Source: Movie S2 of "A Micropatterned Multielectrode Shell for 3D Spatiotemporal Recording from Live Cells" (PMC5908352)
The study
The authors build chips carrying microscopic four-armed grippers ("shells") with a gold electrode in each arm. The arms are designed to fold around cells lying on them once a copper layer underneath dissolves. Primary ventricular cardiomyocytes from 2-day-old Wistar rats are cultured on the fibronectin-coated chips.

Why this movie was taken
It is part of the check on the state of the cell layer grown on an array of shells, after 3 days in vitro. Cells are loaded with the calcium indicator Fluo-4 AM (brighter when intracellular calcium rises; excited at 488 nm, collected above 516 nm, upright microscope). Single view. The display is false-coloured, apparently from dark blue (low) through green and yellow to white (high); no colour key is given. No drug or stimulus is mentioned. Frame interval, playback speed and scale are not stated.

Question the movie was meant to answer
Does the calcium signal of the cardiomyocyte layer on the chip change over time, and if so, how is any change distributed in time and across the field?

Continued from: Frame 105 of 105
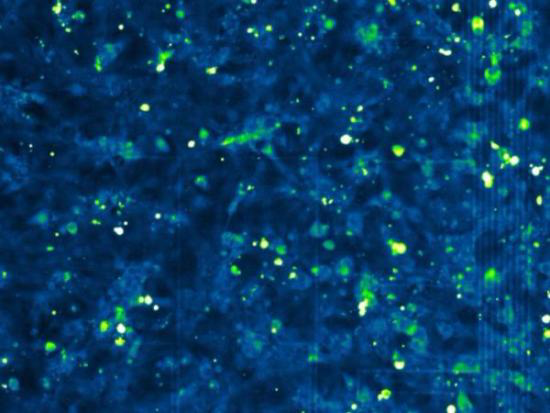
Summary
A layer of neonatal rat ventricular cardiomyocytes repeatedly raises and clears cytosolic calcium, reported by Fluo-4. The movie opens with calcium already falling, probably five frames after an unseen beat, because frame 1 matches frames 37 and 87. The layer is low by about frame 15. Calcium starts rising by frame 31, jumps across the field by frame 32, peaks near 33, is half-way down by 36, then drains slowly to about 53. It stays low until a second sheet-wide jump at frame 82, which peaks near 83 and follows almost the same course, levelling off from about 101. The recorded upstrokes are about 50 frames apart; the unseen one probably came about 36 frames before the first.

In cardiomyocytes, an action potential shared through gap junctions opens L-type channels and triggers ryanodine-receptor release; SERCA and the sodium-calcium exchanger then clear the calcium. The near-simultaneous rises fit this, though the movie shows neither voltage nor these molecules, and contraction itself is not resolved. Between beats, many single cells brighten without recruiting neighbours, several of them repeatedly.

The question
Yes, calcium changes over time; the movie answers this clearly, but the details only partly. Two sheet-wide transients appear, at frames 31–32 and 82, each rising within one or two frames, halving about three frames after the peak and falling over roughly 20. Frames 1–15 probably show the end of an earlier one.

Across the field the rise involves nearly all cells. At frame 31 every region has risen by a similar small fraction, so onset spreads in less than a frame. The edge nearest the branched cell leads by under half a frame in both beats, which could be fast conduction or the order of image readout. A few dark patches stay low.

Local rises are scattered through the quiet periods and the decays, for example near frames 12–14, 21–30, 44–49, 55–60, 65, 71, 77–81, 92–95 and 100–104. Resting signal is the same before both beats, and most puncta are unchanged between those times, so bleaching and lamp drift are negligible. Intervals of about 36 and 50 frames suggest an uneven rhythm. Rate in seconds and true amplitude remain unresolved: no time scale, and a saturated, false-coloured display.

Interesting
One small round cell beyond the end of the elongated group starts to brighten two to three frames before both sheet-wide beats (frames 29 and 79) and is otherwise nearly quiet. It may reach threshold early or even pace the sheet. The timing is real, but two beats with many independently active cells cannot exclude coincidence. A longer recording, and silencing or stimulating that cell, would test it.

A branched cell rises abruptly at frames 27–28 and again at 54–55, fading slowly without recruiting neighbours. It could be a fibroblast or a weakly coupled myocyte releasing stored calcium. I am confident of the rises, not of the identity. Staining for vimentin and cardiac troponin, and blocking IP3 or ryanodine receptors, would test this.

Rounded patches stay bright while surrounding cytoplasm empties (frames 35–40 and 85–91). Their sites are no brighter than their surroundings at each upstroke and peak about a frame later, so they are probably nuclei lagging the cytosol rather than thick cytoplasm. Nuclear transients in neonatal mouse ventricular myocytes are similarly late to peak and decline (PMC4405540). A spindle-shaped cell's body lags in the same way and clears late. Confocal imaging with a nuclear dye and a nucleus-targeted calcium sensor would confirm this.

